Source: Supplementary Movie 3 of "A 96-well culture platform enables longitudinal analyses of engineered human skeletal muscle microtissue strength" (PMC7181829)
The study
The authors grow small 3D muscle tissues (hMMTs) from primary human myogenic progenitor cells in a fibrin-based hydrogel. Each tissue sits in an elliptical chamber of a silicone (PDMS) 96-well plate, anchored around two flexible vertical micro-posts, one at each end. Post displacement is used to measure force without removing the tissue.

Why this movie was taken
It is part of the basic functional description of untreated tissues, here with high-frequency electrical stimulation (20 Hz; the methods give square pulses, 20% duty cycle, 5 V, about 10 V/cm, from two needle electrodes inserted behind the posts). It opens with a title card, then shows a single bright-field view, filmed with an iPhone SE through a microscope at 4X. No fluorescent reporter is described, so the red colour is not a marker. The exact culture day (probably about day 10 to 12 of differentiation), playback speed, frame interval, pulse start and stop times and scale are not stated.

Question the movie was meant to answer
How, if at all, do the tissue and the posts behave over time when 20 Hz pulses are applied?

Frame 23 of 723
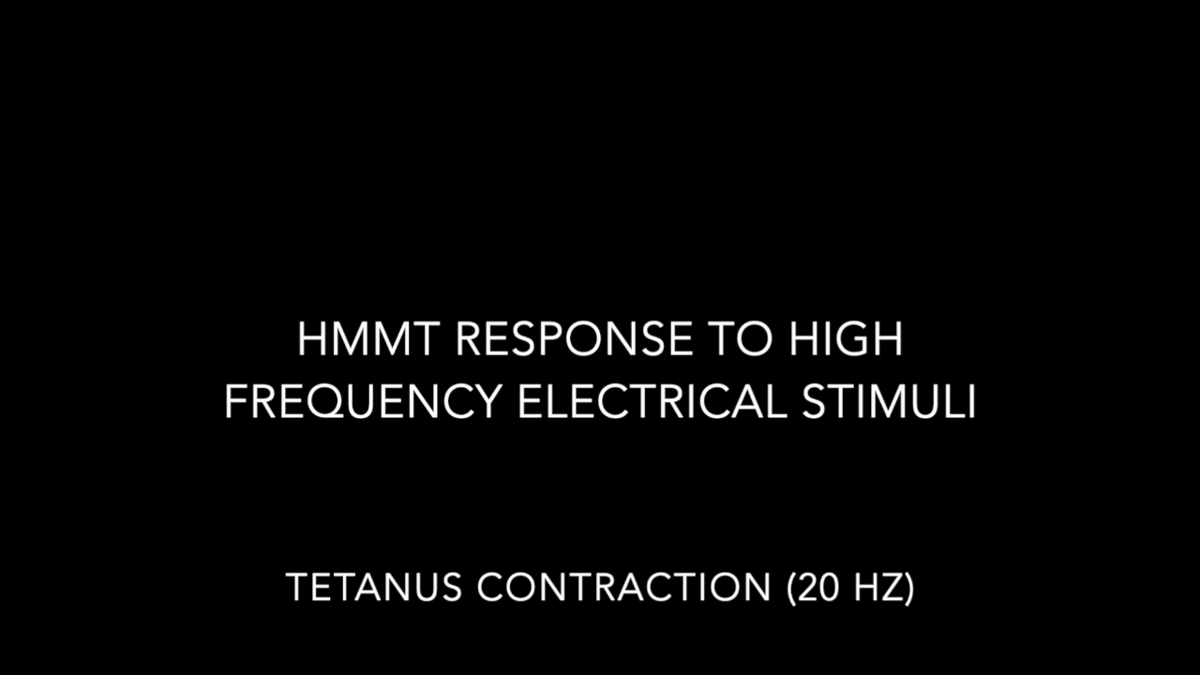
The system is a miniature human skeletal muscle: myogenic progenitors fuse in a fibrin hydrogel into multinucleated myotubes, which align along the line of tension between two flexible silicone posts. The posts act as tendons and as force gauges, because a shortening tissue bends them inward and their elasticity pulls it back out.

In skeletal muscle generally, a depolarised membrane fires an action potential, voltage sensors in the T-tubules open ryanodine receptors, and calcium leaves the sarcoplasmic reticulum. Calcium binding to troponin lets myosin pull on actin until SERCA pumps clear it. Here the field electrodes replace the motor nerve, since no neurons are described in the culture.

At 20 Hz a pulse arrives every 50 ms, probably before calcium and force from the previous one have decayed, so twitches should sum into a sustained pull. The experiment therefore tests whether these myotubes are mature enough to couple excitation to contraction, fuse their twitches and hold force, then relax.

The tissue's state cannot be judged yet: this frame is only a title card, and its words "tetanus contraction (20 Hz)" are the authors' label, not yet evidence. The resting post positions, once visible, will be the baseline.

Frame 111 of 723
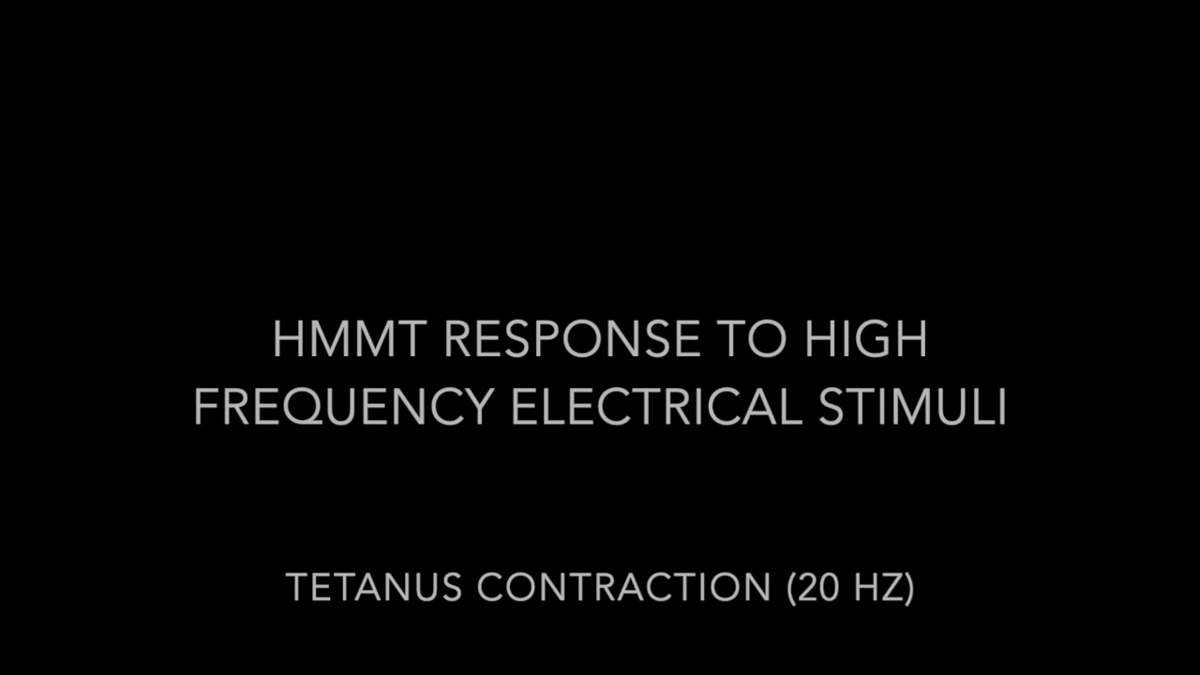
The muscle tissue has still not come into view, because only the fading title card has been shown, so nothing can yet be said about its rest state, its response or when the pulses start.

When it appears, resting myotubes should not necessarily look slack. In engineered muscle generally, cells compact the gel and pull steadily on their anchors, so the posts probably already carry some passive tension, and only inward movement beyond that baseline would count as evoked force. If 20 Hz truly fuses the twitches, the posts should move inward and stay there, with little ripple, until stimulation ends. Separate back-and-forth jerks would instead mean that calcium is cleared and force falls between pulses, and a slow sag during the hold would suggest fatigue or failing excitation. A post that does not move would leave open weak myotubes or no stimulus.

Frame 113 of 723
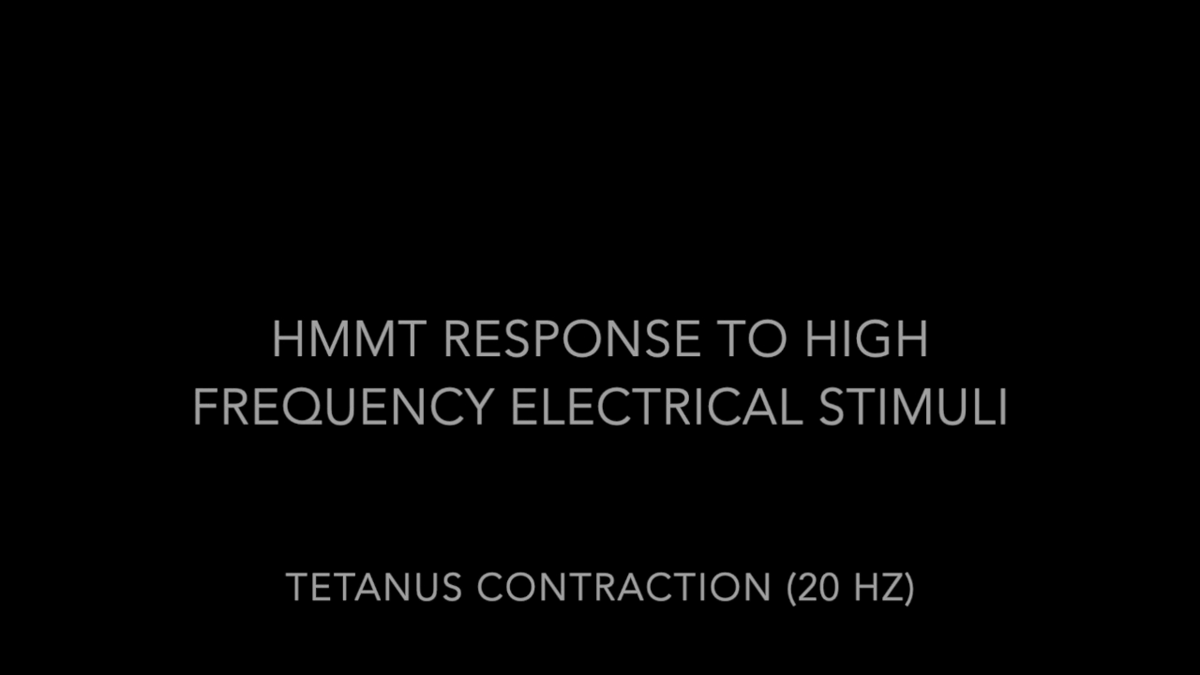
The muscle tissue is still out of view, since only the title card continues to fade, so these frames add no evidence about its resting tension, its response to the pulses or whether stimulation has begun. The dimming belongs to the video edit and reports nothing about the myotubes.

The earlier expectations therefore stand untested. The first useful evidence will be the position of the posts and the shape of the tissue between them when the bright-field view opens. If the tissue is already shortened at that point, the resting baseline will have to come from its relaxation after the pulses stop, because a held contraction and steady passive tension could look alike in a single frame.

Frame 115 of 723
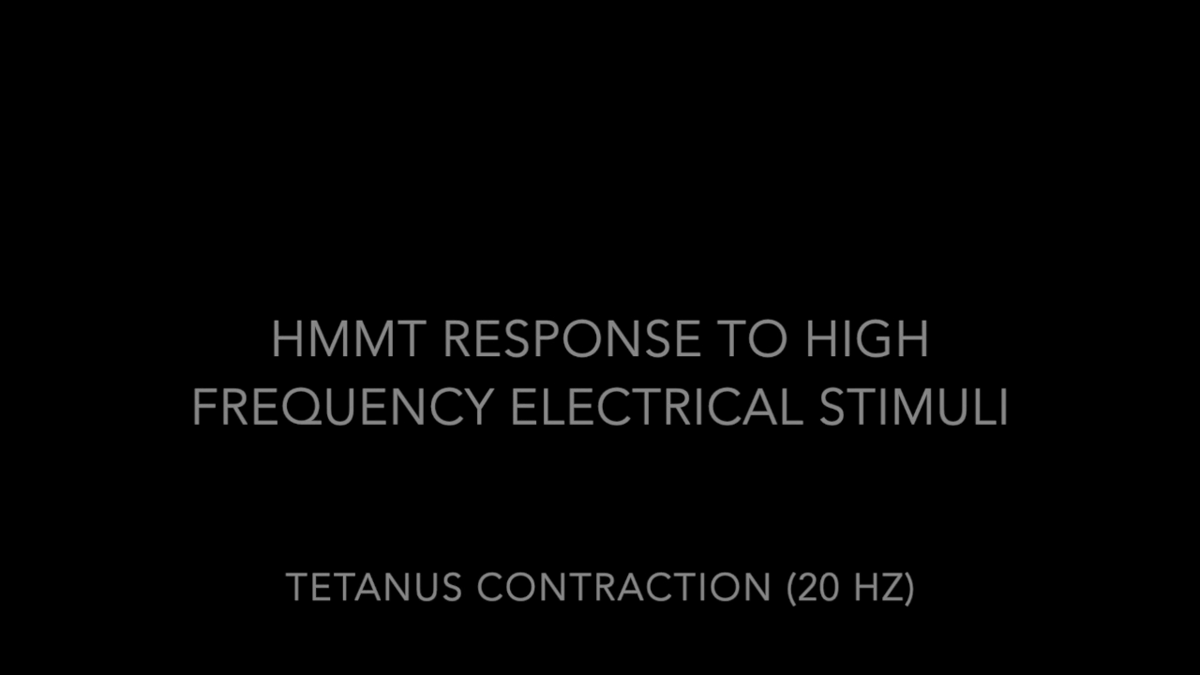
The muscle tissue is still hidden behind the fading title card, so this interval shows nothing of its myotubes, its posts or the start of the pulses, and every earlier expectation remains untested.

One further point will matter when the tissue appears. Field pulses can depolarise any myotube directly, without a nerve or synapse, so a shared inward pull on both posts would show that many myotubes are excitable and mechanically linked from end to end. It would not show that they signal to one another, because mature skeletal fibres, unlike heart cells, are generally not electrically coupled, and the common stimulus alone could synchronise them. If only part of the tissue moved, patchy maturity or an uneven field would both be possible explanations.

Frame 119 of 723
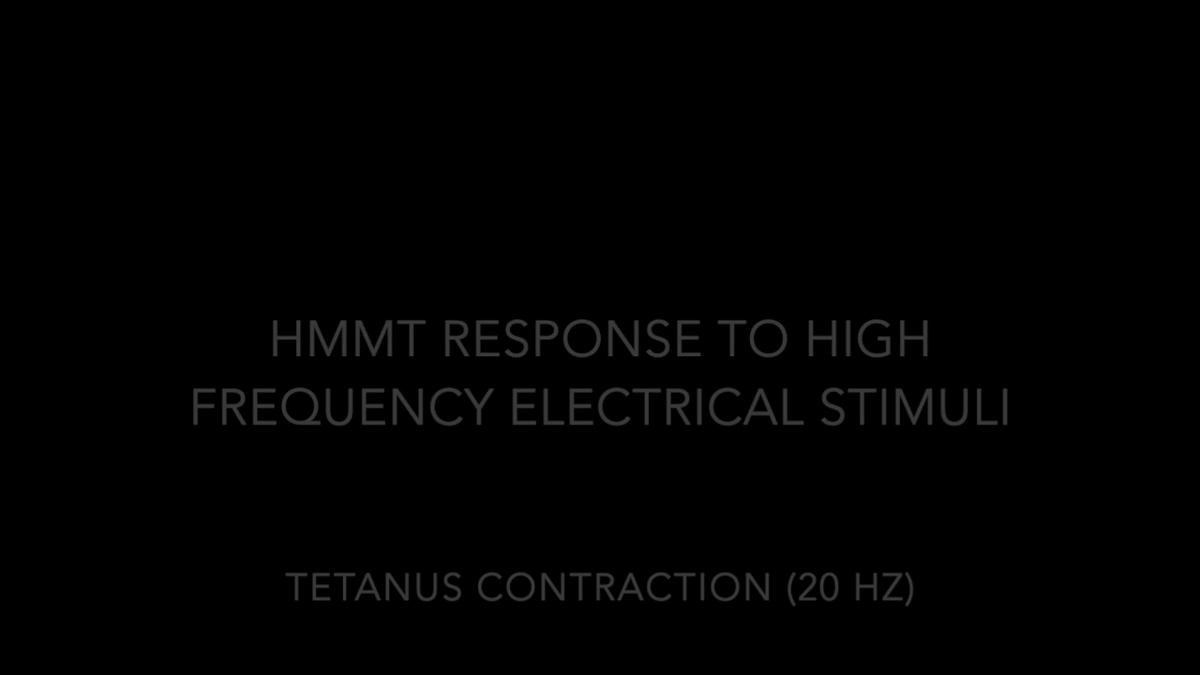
The muscle tissue remains out of view while the title card fades almost to black, so this interval says nothing about its myotubes, its tension or the timing of the pulses, and none of the earlier expectations is strengthened or weakened.

Once the posts appear, the speed of their movement will be informative as well as its size. In skeletal muscle generally, force rises as calcium saturates troponin and crossbridges attach, and stretches the elastic material in series with them. It falls more slowly, as SERCA clears calcium and crossbridges let go. A quick inward pull with a slower return would therefore fit active contraction, whereas a drift over many seconds would fit gel creep or cell-driven compaction better. Because the playback speed is not stated, only the relative speeds of rise and fall can be compared.

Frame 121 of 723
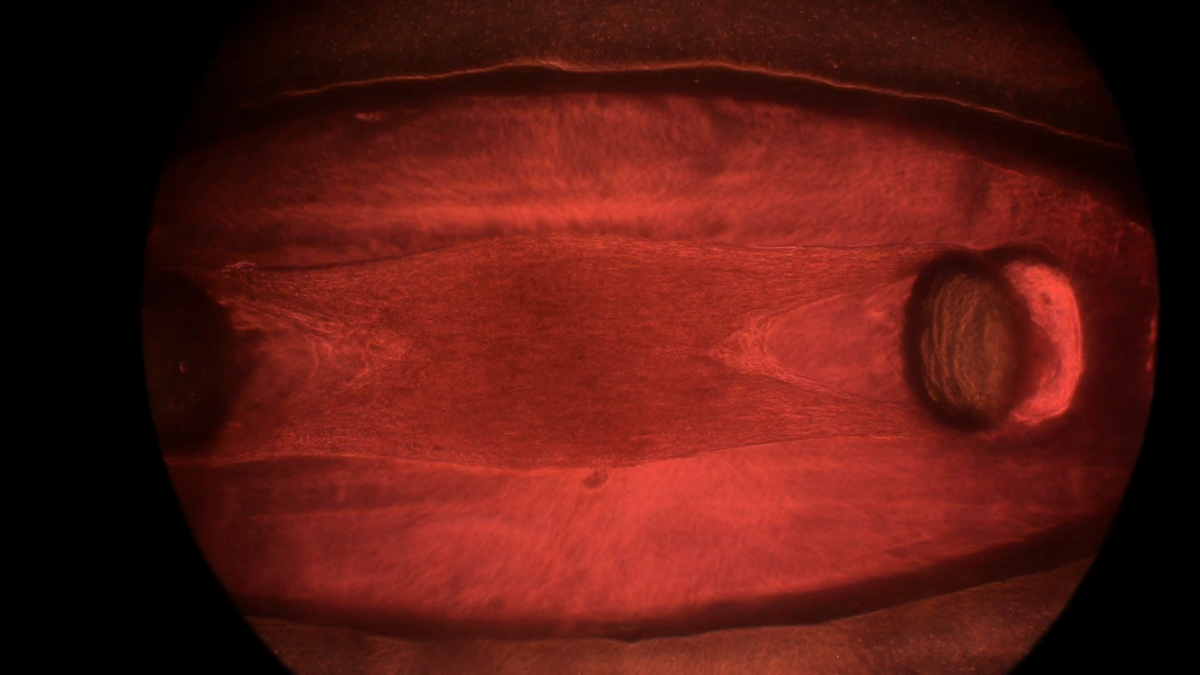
The muscle tissue is now in view as a compact band spanning the two posts, separated from the chamber walls by clear gaps. Its cells have probably pulled the fibrin gel inward during culture. Fine streaks run lengthwise through the dense belly and into the arms that fork around each post, which fits myotubes aligned along the line of tension, although single myotubes and sarcomeres cannot be resolved here. Paler, fibrous webbing with a smooth inward-curving edge fills each fork, probably matrix and cells stretched between the two arms.

The fully visible post shows a dark face displaced toward the tissue from a bright crescent behind it. This would fit a post already bent by passive tension, but its built shape or the viewing angle could also produce the offset. With no earlier view of the tissue, this is a provisional baseline: it cannot show whether the pulses have begun. The other post is cut off by the field edge, so the fully visible one will be the clearer force gauge.

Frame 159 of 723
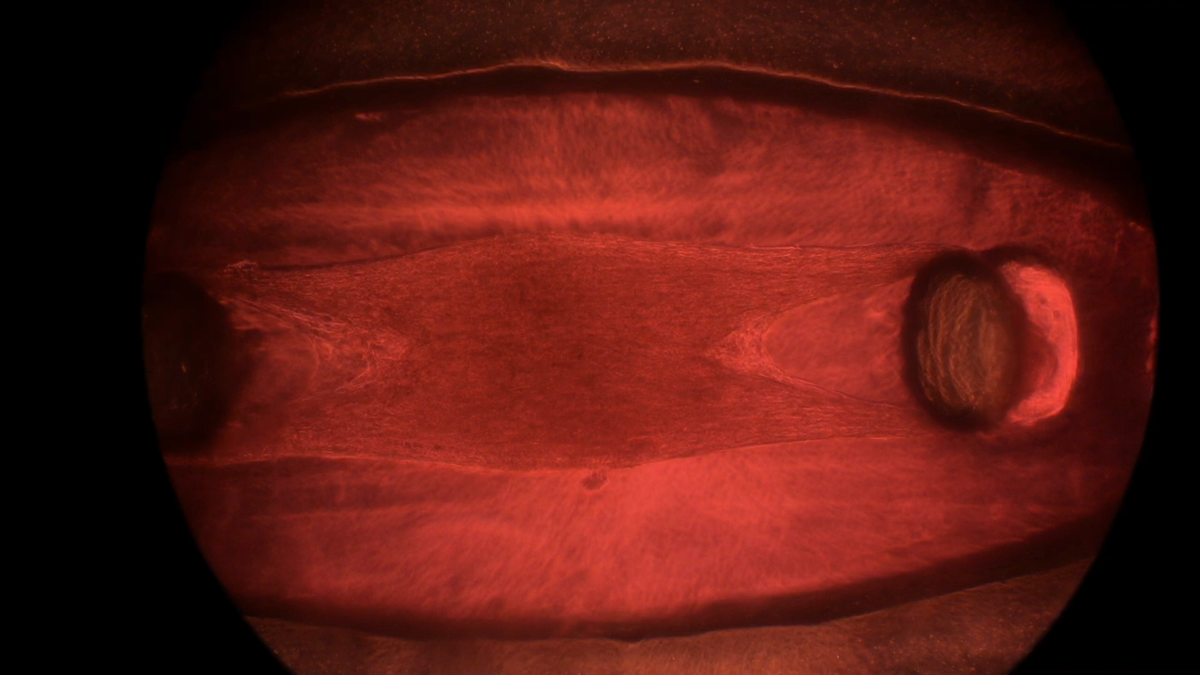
The muscle stays mechanically quiet for most of this interval, then begins a small inward pull in the last few frames. Up to frame 153 the fully visible post, the fork and the belly hold their positions, giving a steady baseline with no twitching visible in the sampled frames. By frame 159 the post, the webbing in its fork and the dark speck beside the belly have shifted slightly toward the opposite post, while the opposite fork has moved a little the other way. The chamber walls have not moved, which argues against stage or camera drift.

This is probably the onset of evoked force: released calcium lets crossbridges attach and the myotubes shorten. The post moves together with its webbing from the start, so there is no sign of slack being taken up first; a tissue already held taut by passive tension would pass force straight to its anchor. The shift is very small, so it must grow or persist to confirm this. Because the bright crescent moves too, it is not a fixed mark of the post's unbent position, as my earlier note might suggest; the chamber wall is the safer reference.

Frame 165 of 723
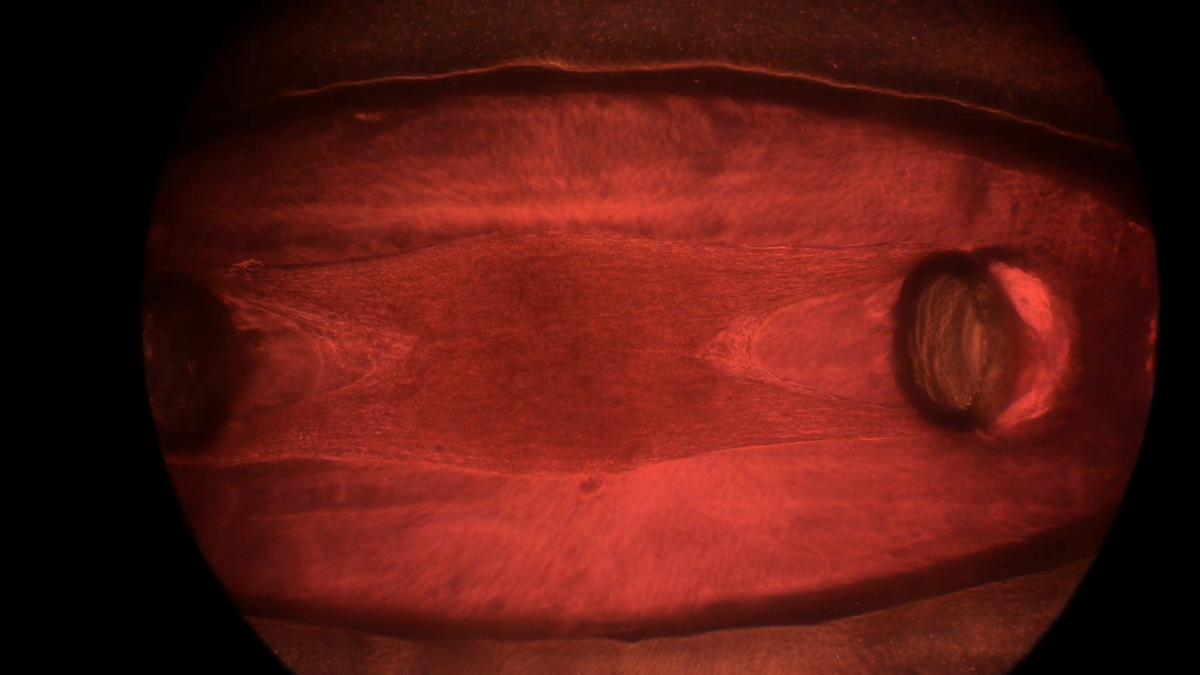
The myotubes are now actively shortening and bending their anchor, which confirms the evoked contraction suspected in the last note. Over six frames the fully visible post moves steadily toward the tissue, the fork webbing beside it is drawn inward, and the opposite fork shifts slightly the other way, so both ends converge on the belly while the chamber walls stay put. The belly also bulges a little sideways, carrying the dark speck outward. Shortening at near-constant volume would do this, whereas a passive stretch would thin the tissue.

The post advances in every sampled frame without springing back. This fits calcium and attached crossbridges building up faster than SERCA can clear them between pulses, so that twitches sum. It is not yet proof of tetanus, because a single twitch would also begin with a smooth rise, and ripple could be missed at an unknown frame rate. The plateau, or its absence, will decide.

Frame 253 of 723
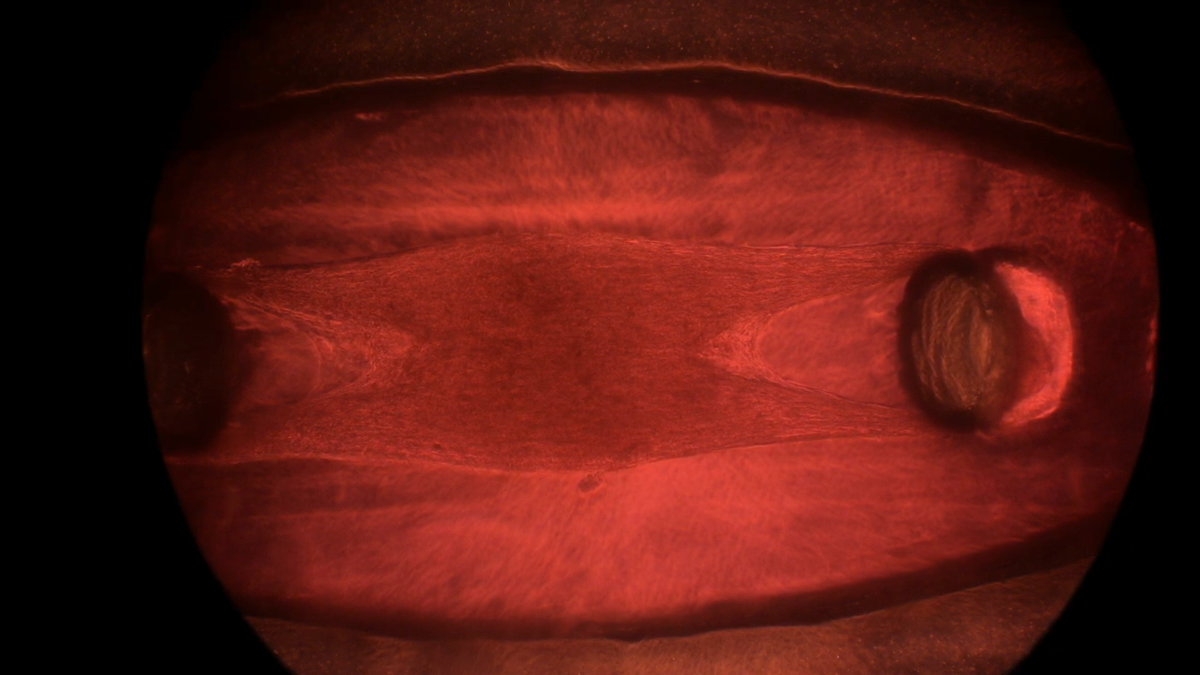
The myotubes finish pulling the post in, hold it there, then relax, giving the plateau a single brief twitch would not be expected to show. By frame 180 the fully visible post has made about 85% of its inward travel. It creeps the rest of the way by about frame 210, while the belly swells further, and is level until about frame 217. This fits a fused, tetanus-like contraction in which repeated calcium release keeps crossbridges cycling against the post's elastic recoil; the late creep is probably series elastic matrix still being stretched, or force still building. Small ripple between the sampled frames could be missed.

The post starts back by about frame 219, has lost nearly a third of its travel by frame 238, and about three quarters by frame 253. The fork webbing follows it, and the dark speck beside the belly settles inward. The pulses have probably stopped, letting calcium fall, crossbridges detach and the bent post re-stretch the tissue. The return gathers speed smoothly from its first yield, so the start of relaxation explains it better than fatigue, although there is no stimulus marker. The large return shows mostly elastic, reversible shortening, not gel creep.

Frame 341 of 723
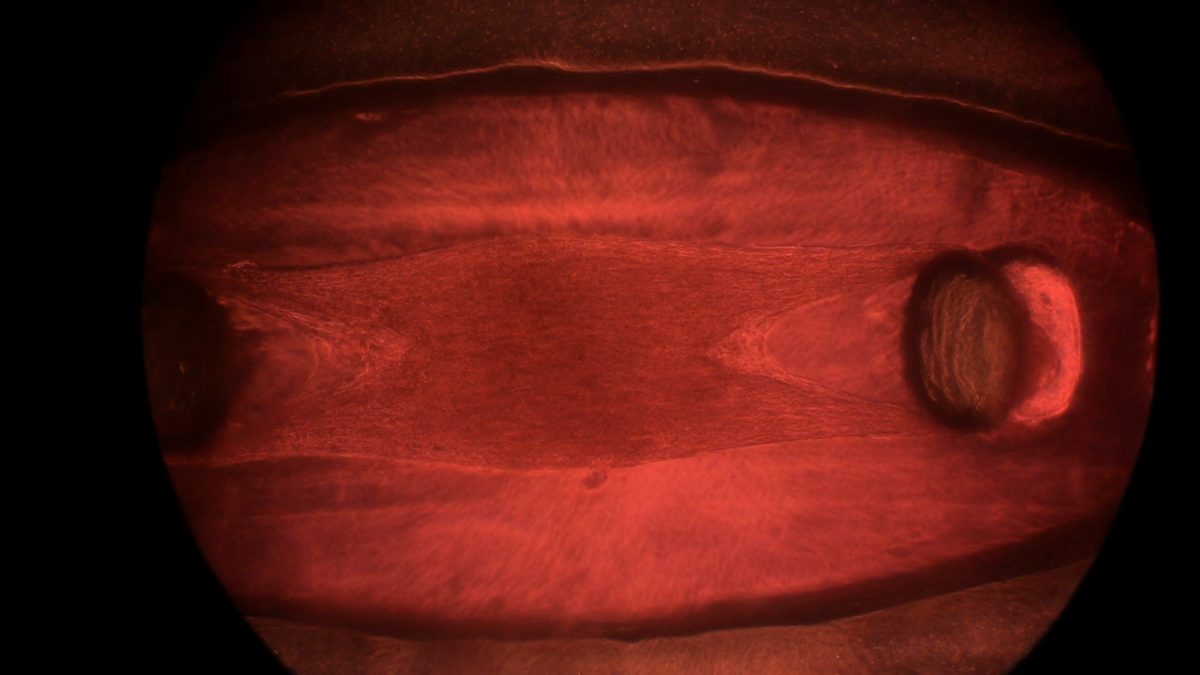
The muscle finishes relaxing and settles into a quiet state, with no further contraction in the sampled frames. The fully visible post keeps drifting outward, but each step is smaller: most of the remaining return comes by about frame 282, and from about frame 297 it is nearly still. Its fork webbing moves with it, the opposite fork retreats slightly toward its own post, and the belly narrows a little, carrying the dark speck inward. The tissue is therefore lengthening from both ends as its sideways bulge reverses.

This fast-then-slow course fits most crossbridges detaching soon after calcium falls, followed by a tail. The tail probably combines the last calcium clearance with slow viscoelastic re-stretching of the matrix; the movie cannot separate them. The tissue still spans the posts taut rather than buckled, consistent with resting passive tension. The lasting stillness supports the pulses having ended, rather than a brief dip in force.

